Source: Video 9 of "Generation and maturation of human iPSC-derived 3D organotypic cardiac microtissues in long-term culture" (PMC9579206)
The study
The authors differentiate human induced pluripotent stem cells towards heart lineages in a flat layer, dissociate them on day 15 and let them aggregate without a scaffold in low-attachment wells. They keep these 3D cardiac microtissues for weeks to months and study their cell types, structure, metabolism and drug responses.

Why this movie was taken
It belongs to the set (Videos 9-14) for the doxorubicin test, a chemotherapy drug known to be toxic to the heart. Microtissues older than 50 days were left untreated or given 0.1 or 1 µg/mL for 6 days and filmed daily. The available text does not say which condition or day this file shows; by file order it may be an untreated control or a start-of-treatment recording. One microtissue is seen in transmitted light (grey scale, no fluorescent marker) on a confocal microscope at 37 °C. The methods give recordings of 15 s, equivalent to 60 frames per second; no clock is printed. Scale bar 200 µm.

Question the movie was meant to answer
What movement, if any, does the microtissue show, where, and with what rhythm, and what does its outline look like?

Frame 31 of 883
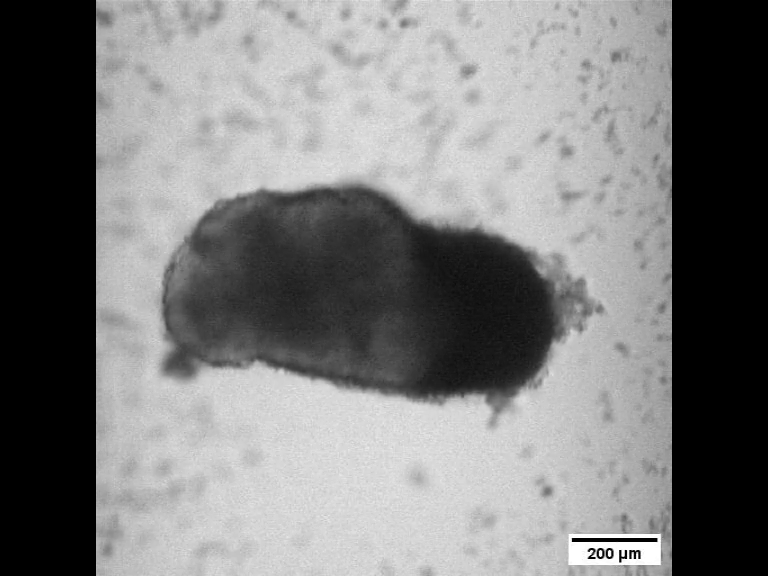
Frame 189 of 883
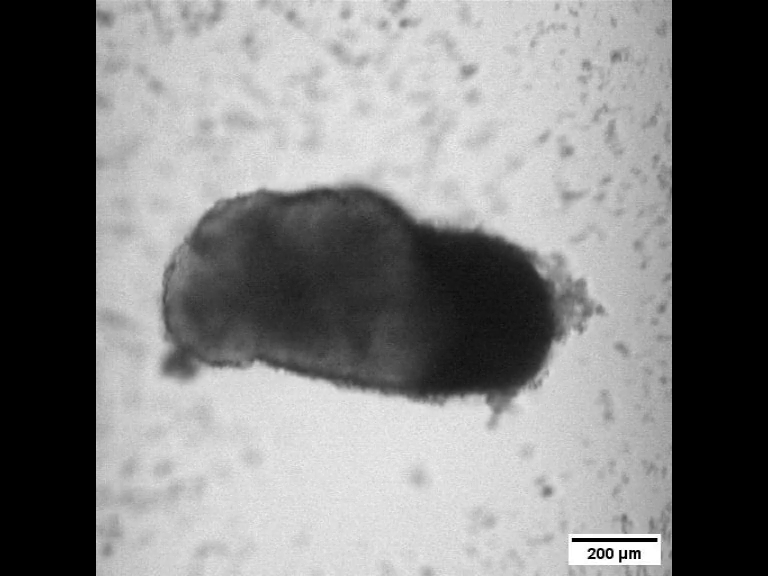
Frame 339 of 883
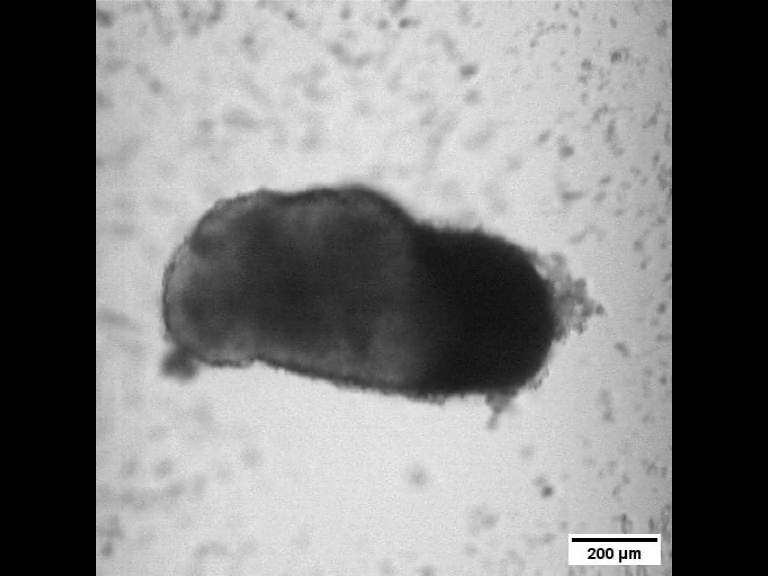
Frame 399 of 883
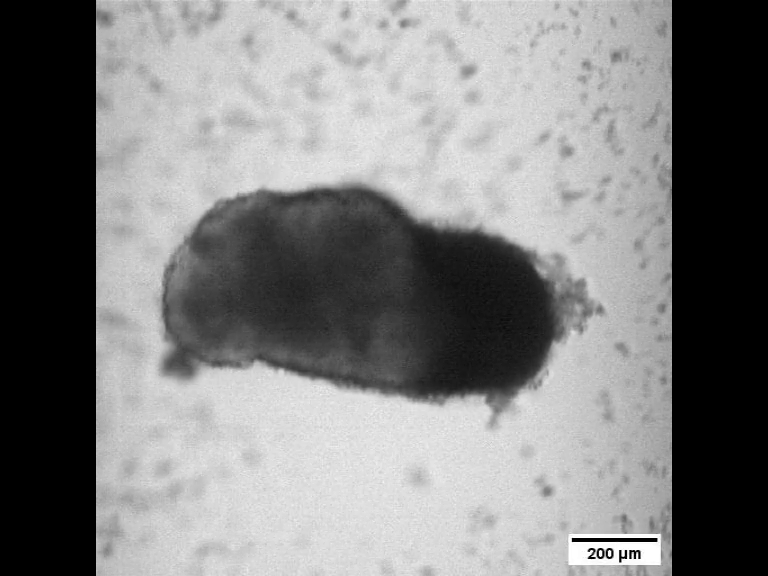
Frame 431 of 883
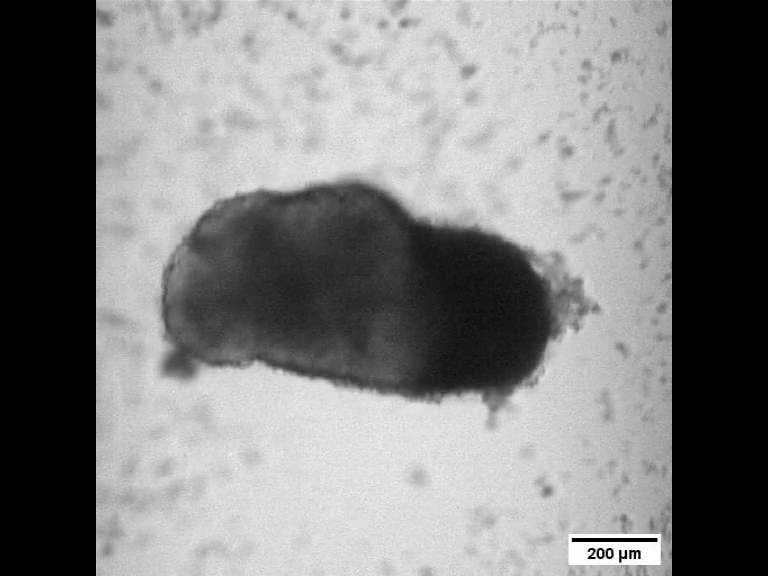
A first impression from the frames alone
Two regions contract in step but relax at different speeds, in every measured beat. Seen: the dense end and shoulder start and peak within one or two frames of each other, yet half recovery takes about 90 ms at the dense end and about 155 ms at the shoulder (for example frames 760-784). When the dense end is about three-quarters recovered, the shoulder still holds roughly half its lift. Knowledge: relaxation depends on calcium reuptake, cross-bridge detachment and elastic recoil. Inference: the tissue may hold cardiomyocytes with different action-potential length or calcium clearance, or different passive viscoelasticity, under one shared trigger. Regional relaxation lag could be a drug readout that beat rate misses.

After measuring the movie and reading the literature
Slow shoulder bulge in one beating tissue
In one beating lab-grown piece of human heart tissue, a bulge on one side settled back more slowly than the dark end in 28 of 28 beats, but the film cannot tell whether this comes from slower muscle, passive give in the tissue, or the piece rocking.

What cannot be tested comes first: this film has no calcium, voltage, stiffness or depth signal, so the cause of any difference in relaxation is open.

The observation holds, for one tissue. Over 28 beats the dense edge falls from peak to half in 86 ms and the shoulder in 137 ms, slower at the shoulder in 28 of 28. A second edge method gives 79 and 128 ms, again 28 of 28. Rise and peak agree within half a frame. Only every second frame was available, but two methods agree.

The two edges are not alike, however. The dense edge moves inward; the shoulder moves outward. The dark part mostly travels as a block, its inner boundary moving 4.0 px and its outer end 4.65 px, so its edge mixes local recovery with motion of the body. Measured within the tissue, shoulder width follows end-to-end shortening almost in proportion (R2 0.977), and its half recovery is only 17 ms longer, in 21 of 28 beats, or 27 of 28 by width at half height. This does not dispose of a regional difference, because end-to-end length contains the light domain, where the slow tail lies: light-domain shortening outlasts dense shortening by 3.55 frames in 25 of 28 beats. The dense shortening is about 1 px and rests on a shading boundary, so this is suggestive only.

The control movie from day 6, very likely the same tissue, speaks against a stable regional difference: light and dense shortening recover alike (8 of 17 beats longer). It also weakens the simple bulging account: width fits shortening poorly (R2 0.63) and outlasts light shortening in 16 of 17. The edge lag is there in 17 of 17, but the shoulder edge now peaks late as the body rocks. Video 10 shows a slow outward edge; Video 11 does not.

My best reading, at about 55%, is a shoulder bulging as its neighbouring light domain is shortened, with a dense edge made to look fast by body motion. A slower contraction in the light domain, creep, and tilt remain possible. Figure 4 shows cardiomyocytes crowded in one bulb with MYL7-positive strands elsewhere in another tissue, which fits but does not test this.

The paper passages and Figure 8 give beat rates and whole-tissue traces, not regional relaxation. The nearest opened paper shows a non-contracting zone stretched by contracting neighbours (PMC9662801). What is left as new is the timing of the bulge's recovery in one uninjured tissue.

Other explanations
(1) A slower or later active contraction in the light domain holds the bulge, about 25%. For: light shortening outlasts dense in 25/28; left tip moves inward late (0.88 px at 11 frames); lower light block has greatest area loss (-2.3%) near 9 frames against 3; flanks narrow late; MYL7-positive, MYL2-poor strands in the lighter lobe of another tissue, Fig. 4C. Against: 8/17 in Video 12; patchy strain maps and no clear matching darkening. (2) In-plane and out-of-plane rocking produces most of the gap, about 30%, overlapping with the best reading. For: left tip swings out then in; clear rocking in Video 12. Against: in-plane translation cannot explain the slow tail in light-domain length or width; tilt is untestable in one plane. (3) Viscoelastic creep of stromal tissue, about 25%. For: creep term raises R2 0.977 to 0.990. Against: small gain. (4) Two cardiomyocyte populations with different action potential or calcium decay (the reader's first suggestion): a version of (1), untested, about 10%. (5) Noise or compression: rejected for the edge gap (28/28, two methods), possible for the 17 ms width residue. Shares overlap.

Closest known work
Nearest, PMC9662801 (opened by passages): a laser-injured non-contracting zone of an engineered cardiac microtissue is stretched (+0.6%) by its contracting neighbours, likened to systolic bulging. Same: one region deforms outward while another shortens. Left as new here: an unstressed self-organised tissue, with the slow recovery of the bulge timed; one tissue only. PMC10799933 (opened by passages): whole-field versus local video tracking of cardioids; no two-region relaxation lag seen. PMC11035500 (opened by passages): chamber cardioids differ in calcium transients and become coordinated; calcium, not bulging. PMC10643565 (not opened, listing): says 2D methods are ill-suited to 3D contractility.

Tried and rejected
An earlier version of this report called the gap mostly an effect of sliding; withdrawn, because end-to-end length includes the light domain and light-domain length itself has the slow tail. Optical-flow strain maps: patchy, unreliable in the dark end. Darkening as a thickening signal: dominated by moving edges. Contours and column widths folded on the PCA onset in Video 12: misaligned, replaced by edge-based onset. Dense-only shortening: measured, about 1 px, not trusted as decisive. Not run: depth tracking, calcium, voltage, recoil with contraction blocked.

